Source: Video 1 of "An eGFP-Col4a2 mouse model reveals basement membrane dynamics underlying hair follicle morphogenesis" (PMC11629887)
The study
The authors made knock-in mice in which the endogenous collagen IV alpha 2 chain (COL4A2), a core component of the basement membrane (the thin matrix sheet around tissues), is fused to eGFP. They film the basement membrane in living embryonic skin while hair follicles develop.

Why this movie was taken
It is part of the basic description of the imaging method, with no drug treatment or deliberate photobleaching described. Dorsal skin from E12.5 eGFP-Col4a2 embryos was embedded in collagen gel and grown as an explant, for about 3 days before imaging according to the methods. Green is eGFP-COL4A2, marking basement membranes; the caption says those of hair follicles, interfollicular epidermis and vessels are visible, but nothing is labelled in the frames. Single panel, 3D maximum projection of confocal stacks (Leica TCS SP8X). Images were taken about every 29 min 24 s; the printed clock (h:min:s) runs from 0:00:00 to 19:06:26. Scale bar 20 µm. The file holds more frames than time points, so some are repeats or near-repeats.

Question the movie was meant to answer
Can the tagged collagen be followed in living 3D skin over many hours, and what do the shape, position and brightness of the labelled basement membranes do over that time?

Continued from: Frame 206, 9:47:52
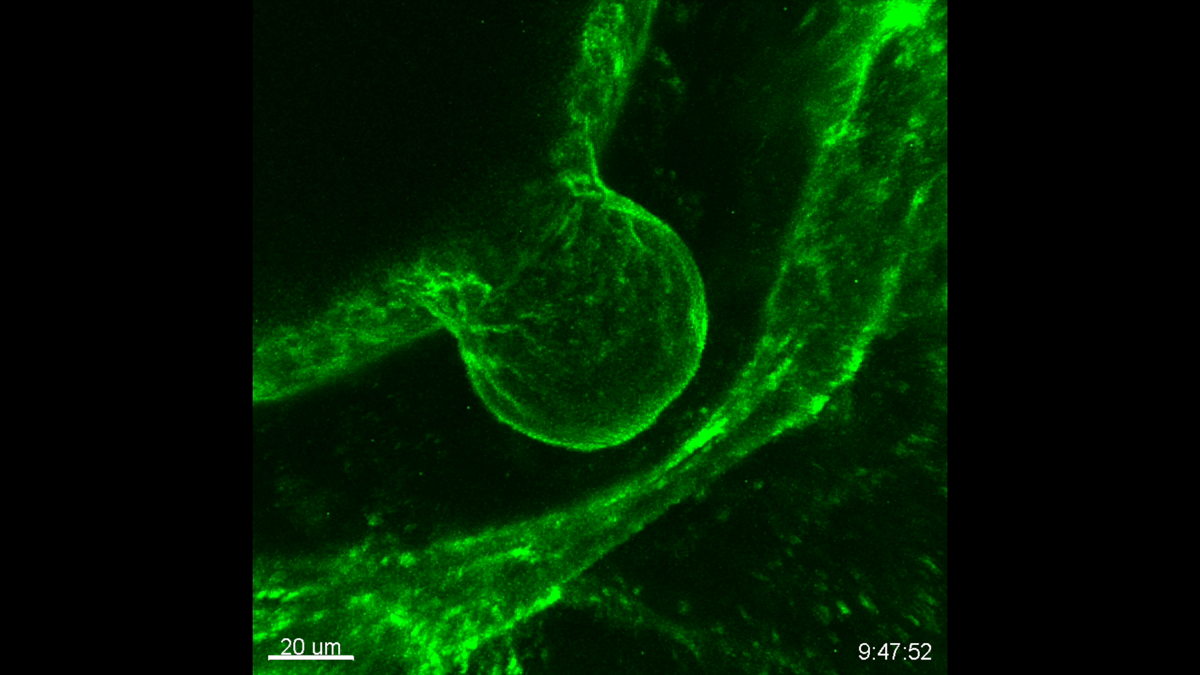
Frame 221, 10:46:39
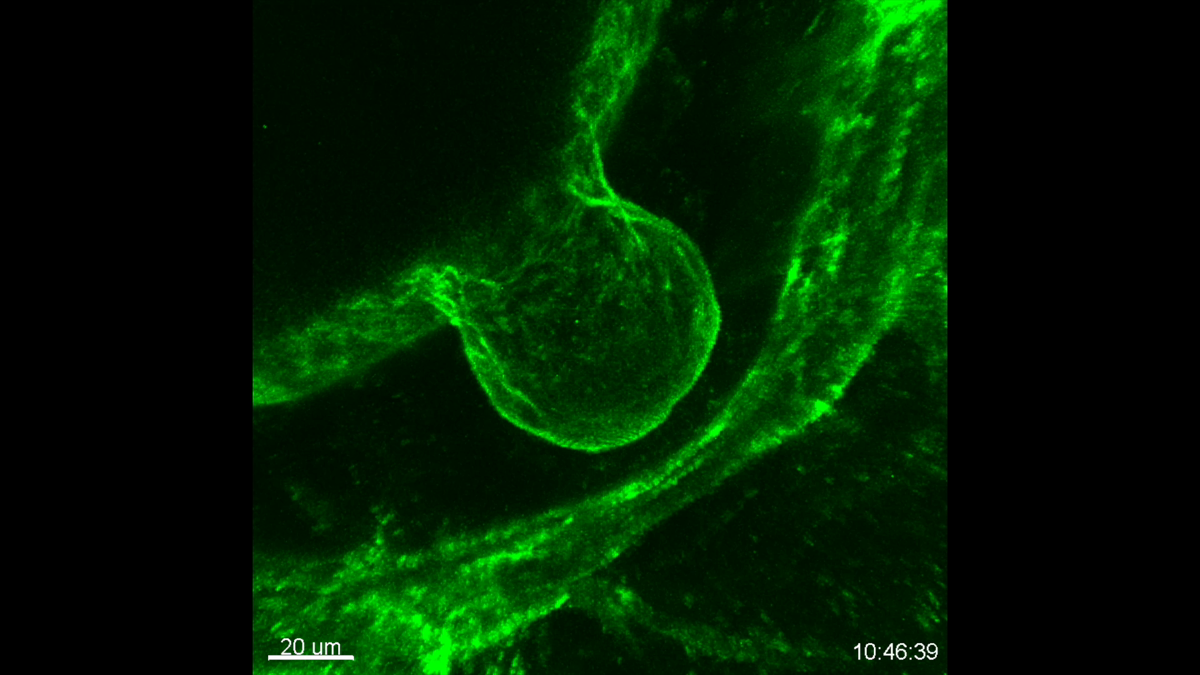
The follicle swells toward the vessel, its wall there advancing about 3 µm over the hour, in roughly equal steps. The nearby neck corner shifts about 1–2 µm the same way, so part of this is displacement. The deepest edge barely moves while the far neck corner shifts less than 1 µm, so the bud also broadens by perhaps 1–2 µm. Its covering remains unbroken but again comes to a blunt point facing the vessel, probably where epithelial cells push unevenly.

The neck folds keep turning over. A clear ring about 7 µm wide opens at the corner away from the vessel at 10:17 and has crumpled by 10:46, while a long strand sharpens along its flank. The vessel-side ring becomes crossing strands that run into the bud. Rings that last no more than about an hour further support mobile folds in the basement membrane.

In the vessel, the outlined pocket narrows between newly bright patches, while the bright waist streak thins. Perivascular or endothelial cells probably shift and bunch existing collagen IV, although local deposition or tilt could contribute. The outer-wall branch is now a distinct tube more than 60 µm long, brightening along much of its length together, as a vessel rising into the imaged depth would.

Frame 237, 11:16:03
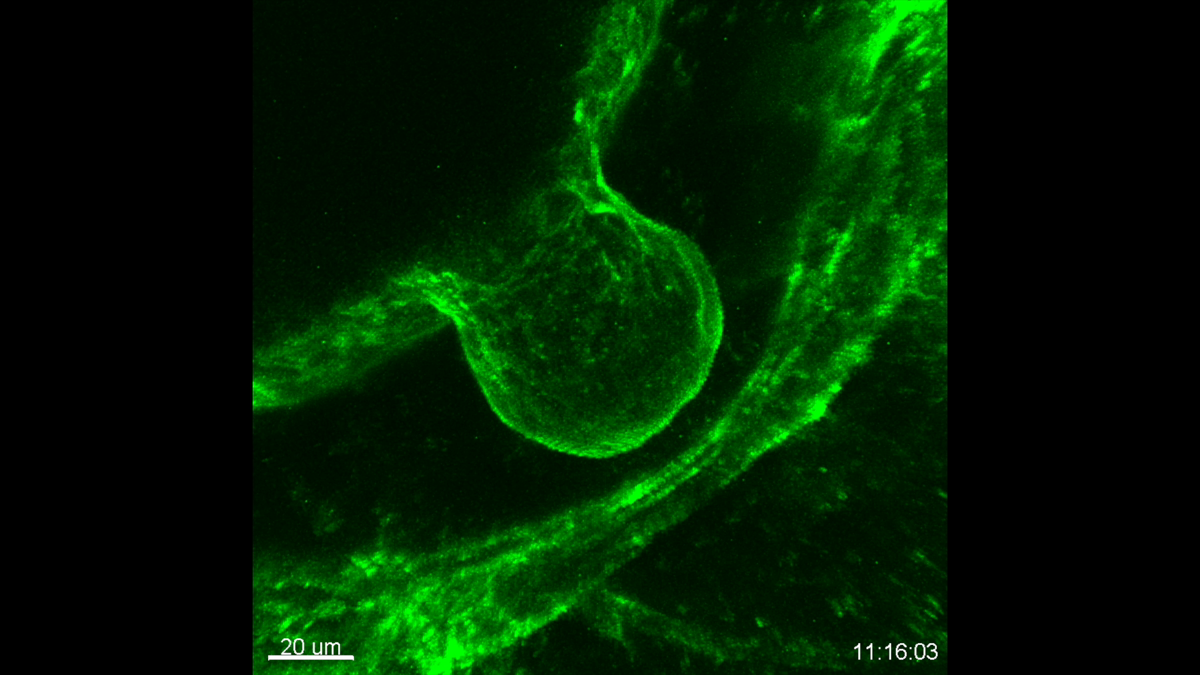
The follicle extends again while its neck stays anchored: its deepest edge advances about 1.5 µm in half an hour as both neck corners hold nearly still. The adjoining epidermis sags about 1 µm at its far end, so some tissue drift remains possible; uneven growth is the likelier reading. The long strand on the flank away from the vessel disperses into diffuse patches, while the tip gains a broader band of fine parallel arcs. A fold there probably opened and released basement membrane surface as epithelial cells pushed outward, though tilt could also widen the band. On the vessel-side shoulder, the sheet flattens and an inner line separates from the rim, probably a new shallow fold. Slack thus seems to move around the bud without any visible break.

In the vessel, the outlined pocket loses its edge and collagen IV bunches into parallel streaks along the waist. A short strand on its outer wall upstream becomes straighter, perhaps a perivascular process. It is separate from the long downstream branch, which keeps its course.

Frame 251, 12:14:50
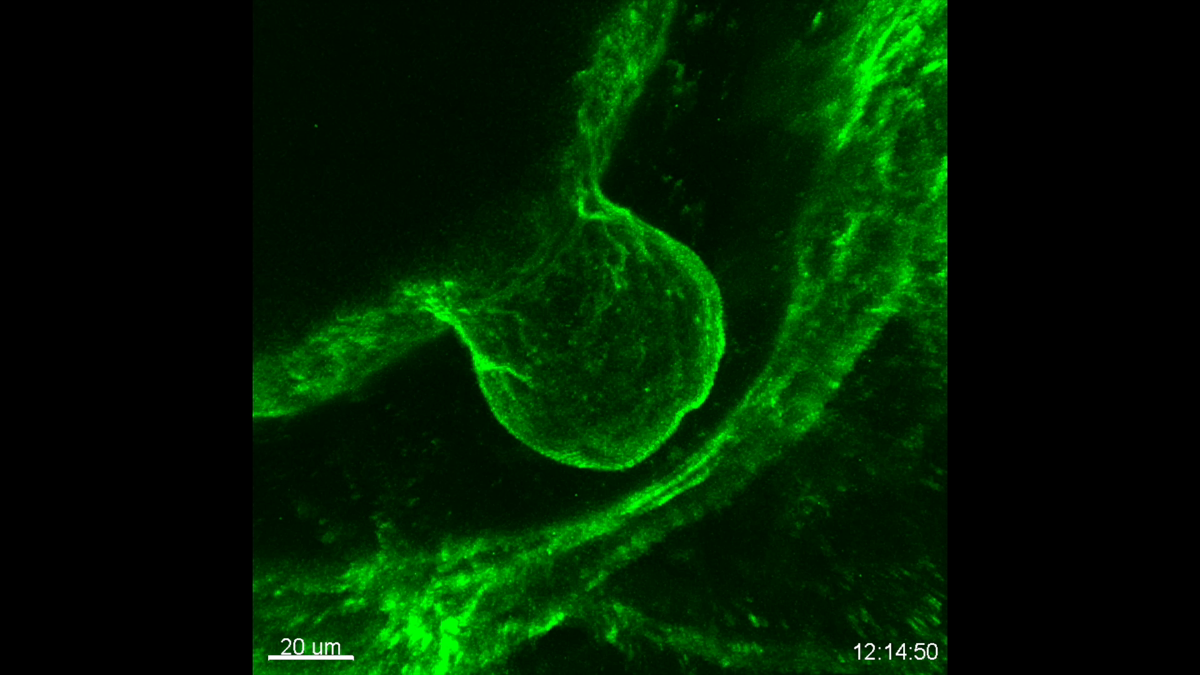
The follicle's basement membrane is buckling in some places and flattening in others as the bud descends. Its deepest edge moves about 2.5–3 µm, mostly in the second half hour, but the adjoining epidermis sinks up to 2 µm, so true lengthening is probably only about 1 µm.

On the vessel-facing flank, a small notch appears by 11:45 and deepens by 12:14 without breaking the rim. An uneven epithelial push or a dermal cell in the narrow gap could dent the sheet. On the opposite flank, a bright strand appears by 11:45 and now runs roughly 13 µm into the bud, probably an inward fold. Its return to the flank where the earlier strand dispersed means slack is not simply used up by growth. Meanwhile, the shoulder's separate inner line merges into a broad band of arcs, so that fold is probably flattening.

The vessel's bright far-wall patch shrinks, then disappears, although parallel waist streaks persist. Wall rearrangement or tilt explains this as readily as collagen IV loss.

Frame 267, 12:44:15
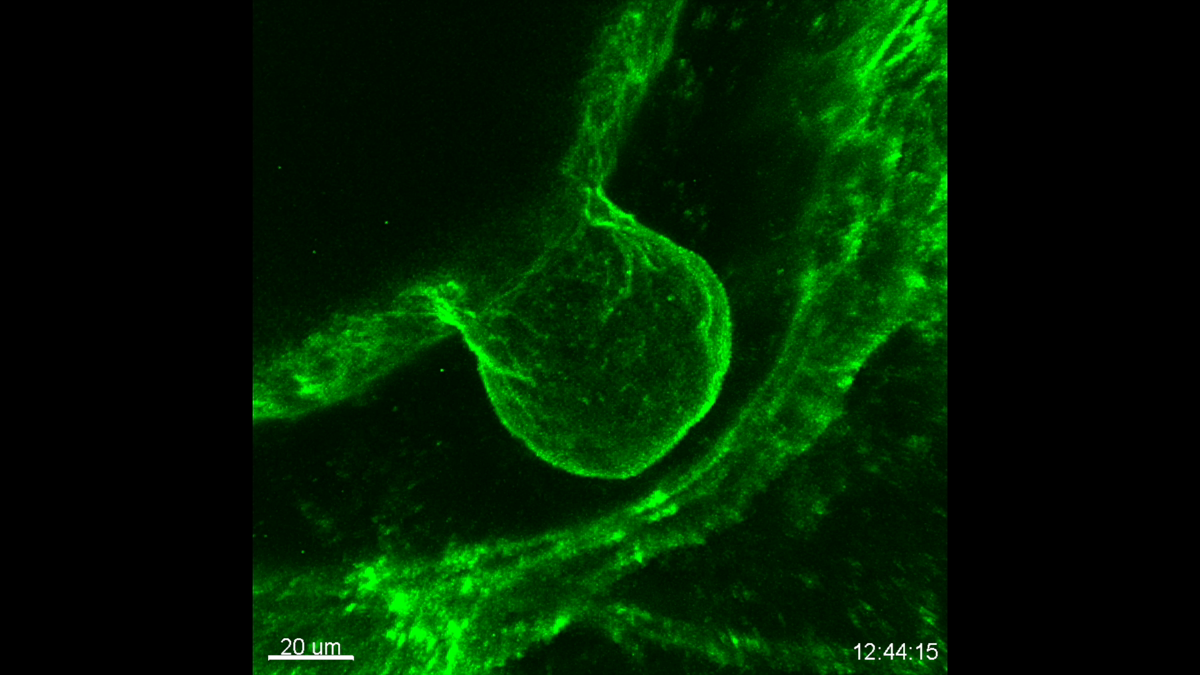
The follicle smooths out one dent in its basement membrane and forms a fold elsewhere, while much of its movement is shared with the tissue. Its deepest edge advances about 2 µm, but both neck corners, the adjoining epidermis and the vessel's facing wall shift roughly 1–2 µm the same way, so true lengthening is probably 1 µm or less.

The notch on the vessel-facing flank flattens into a nearly straight stretch with an unbroken rim. As with the earlier kink, this recovery favours a passing local push on a flexible sheet. Higher on that side, the band of arcs separates again into rim and inner line, with a small inward cusp, so the fold I thought was flattening has reformed or shifted. The opposite flank's bright strand weakens, while a curved strand from the vessel-side neck corner sharpens.

In the vessel, parallel waist streaks break into compact patches and the outer wall becomes scalloped. Endothelial or perivascular cells may be bunching collagen IV, though a depth shift could contribute.

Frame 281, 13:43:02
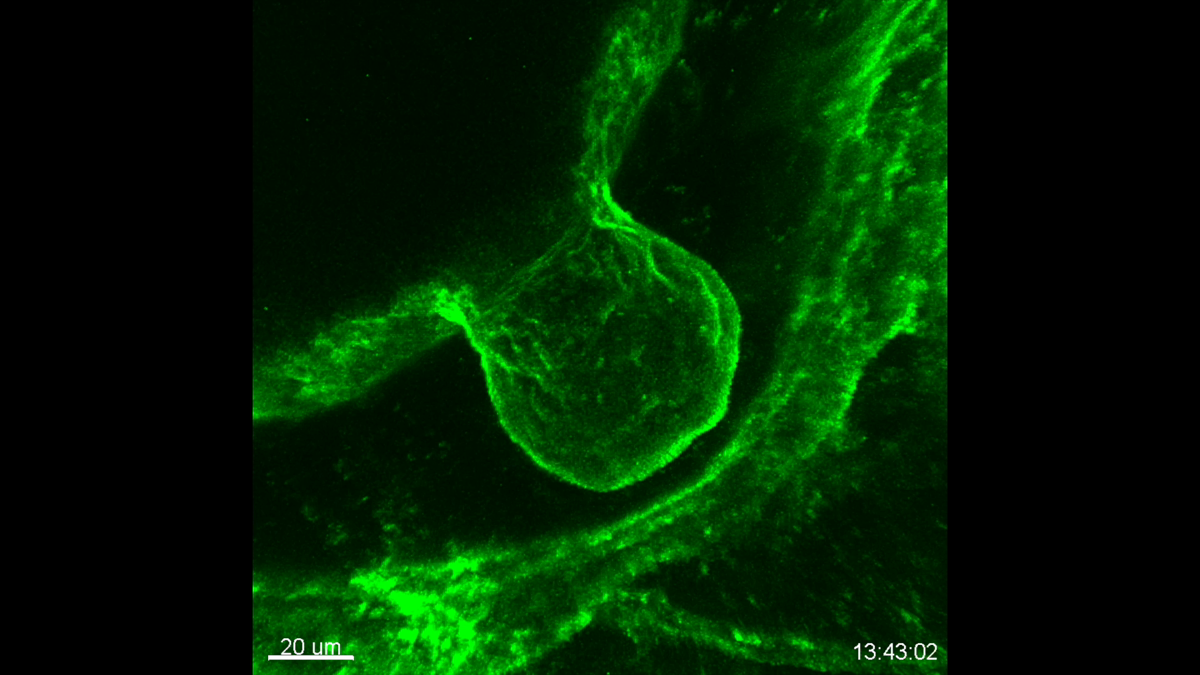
The follicle now truly lengthens: its deepest edge advances about 3 µm, mostly in the first half hour, while the neck corners and adjoining epidermis barely descend. A brief push by epithelial growth or rearrangement fits this, supporting pulsed growth. The bud also shifts about 2 µm sideways toward the vessel, as does part of the neck.

The basement membrane stays unbroken, but a notch returns to the vessel-facing flank by 13:13, then opens into a shallow bend beside a blunt corner. Its recurrence weakens my reading of a single passing push and suggests a repeatedly stressed or more flexible spot. At the shoulder, the inner line becomes longer and more distinct from the rim, probably a widening fold, while the vessel-side neck loop narrows to a pinch.

The vessel's compact waist patches spread into fine parallel lines, and its bud-facing wall recedes slightly, leaving a narrow dermal gap. Dermal cells may transmit pressure and stretch existing collagen IV here, although tilt or independent wall remodelling could also explain this.

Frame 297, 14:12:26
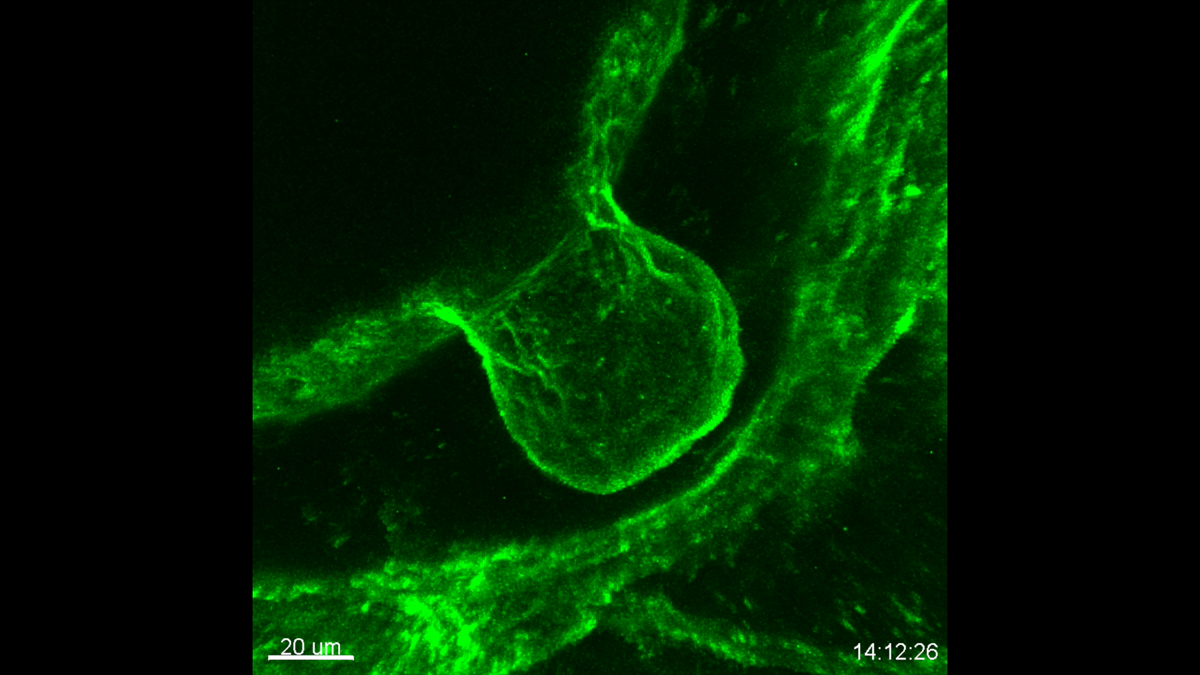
The follicle is redistributing its covering rather than lengthening: its deepest edge advances less than 1 µm while the neck holds, so the push of the last hour has paused. On the vessel-facing flank, the blunt corner softens and a small bulge of about 1 µm appears higher up, without a visible break. Epithelial cells are probably pressing at a new spot. Beside it, the shoulder's inner line fades and moves closer to the rim, so that fold is probably flattening and may supply surface for the bulge, though tilt could do the same.

At the neck, the vessel-side pinch opens into a small loop, and its strand extends further along the shoulder. Slack seems to pass between neighbouring folds.

The vessel's bud-facing wall recedes only about 1 µm, leaving a thin strand in the gap, while its outer wall becomes concave above a spur. The fine waist lines mostly merge into diffuse signal. Wall cells are probably pulling existing collagen IV into new shapes; the facing wall moves about as little as the bud, so pressure through the dermis is neither supported nor excluded here.

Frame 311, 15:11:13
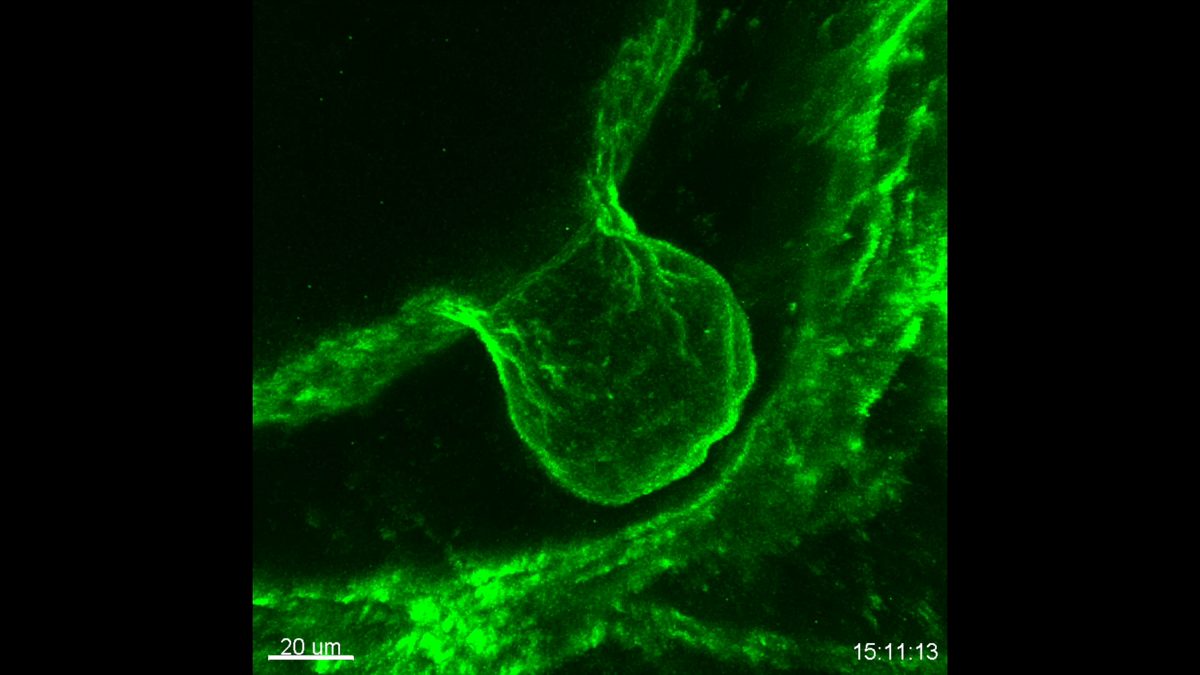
The follicle is extending again after its pause, while the whole bud slides toward the vessel. Its deepest edge advances about 2.5 µm, split fairly evenly over the hour, and the neck descends 1 µm or less, so true lengthening is probably 1.5–2 µm. The 2–4 µm sideways movement is shared by the neck and adjoining epidermis, so it is mostly displacement.

As the bud extends, its basement membrane buckles facing the vessel: a small step appears by 14:41 and persists without a break. Its return on this flank supports a repeatedly stressed or flexible stretch. Higher up, the inner line separates clearly from the rim, so the fold I thought was flattening had not been used up. The vessel-side neck strand splays into finer branches, one reaching about 30 µm into the bud, probably redistributed slack or tension-aligned collagen IV.

The vessel's facing wall recedes about 2 µm, preserving a narrow dermal gap, so transmitted pressure is plausible again. Its outer spur disperses and collagen IV brightens in patches upstream along the far wall, by bunching, tilt or local deposition.

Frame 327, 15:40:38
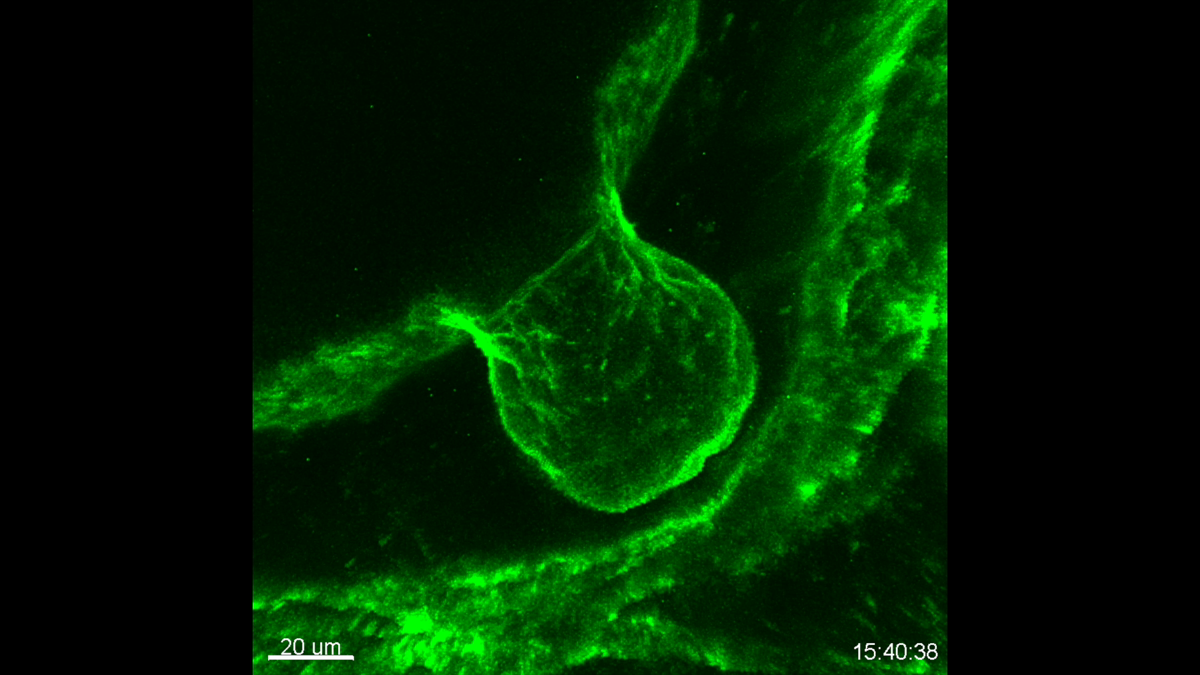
The follicle is now broadening away from the vessel more than it lengthens. Its flank on that side bulges outward about 2.5 µm while the vessel-facing edge stays put, widening the bud to roughly 60 µm. Its deepest edge advances about 1.5–2 µm, but the far neck corner also sinks about 2 µm, so true lengthening is uncertain. Epithelial cells are probably rearranging or pushing on a new side, and the covering remains unbroken.

The bulge sharpens the far neck corner, and strands along that flank give way to short branches inside the bud, so existing folds probably supplied some surface. At the opposite corner, the folds gather into one compact pinch, and the long strand seen earlier breaks up. The shoulder's inner line fades, but the vessel-facing step persists, favouring a lasting local buckle.

The vessel's facing wall recedes about 2–3 µm and becomes angular, consistent with dermal pressure. Far-wall streaks become a curved edge around a dark pocket, perhaps a shifting perivascular cell or a depth change.

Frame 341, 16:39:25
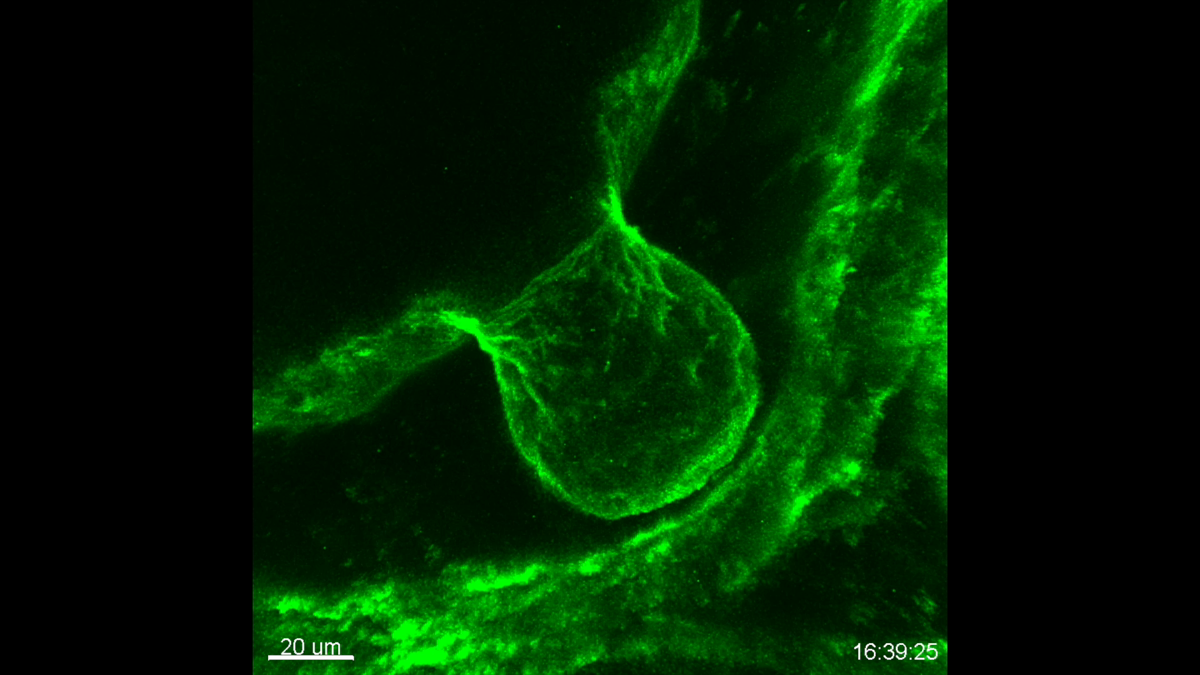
The follicle takes back its sideways bulge and extends slightly. Its flank away from the vessel draws in about 1–1.5 µm, mostly in the second half hour, while its deepest edge advances about 1–1.5 µm from a nearly stationary neck. Epithelial cells are probably rearranging to lengthen and slim the bud.

The vessel-facing step softens by 16:10, then opens into a smooth curve with a broad band of arcs, correcting my reading of a lasting buckle. The unbroken basement membrane probably unfolded there, though tilt could widen the band. Higher up, the inner line returns with a small loop beside the rim. At the far neck corner, short branches give way to a clear strand about 20 µm long, while the vessel-side strands branch further inward, so slack again seems redistributed.

The narrowing dermal gap and smoother facing wall still allow pressure transmission. By 16:10 the vessel's curved inner edge has lengthened into the border of a strip roughly 10 µm wide along the side facing the bud, with a darker band behind it that persists. This could be one vessel parting from a bundle, a fold in the wall, or a change in depth. A bent, collagen IV-rich ridge forms on the far side, probably from wall-cell rearrangement.

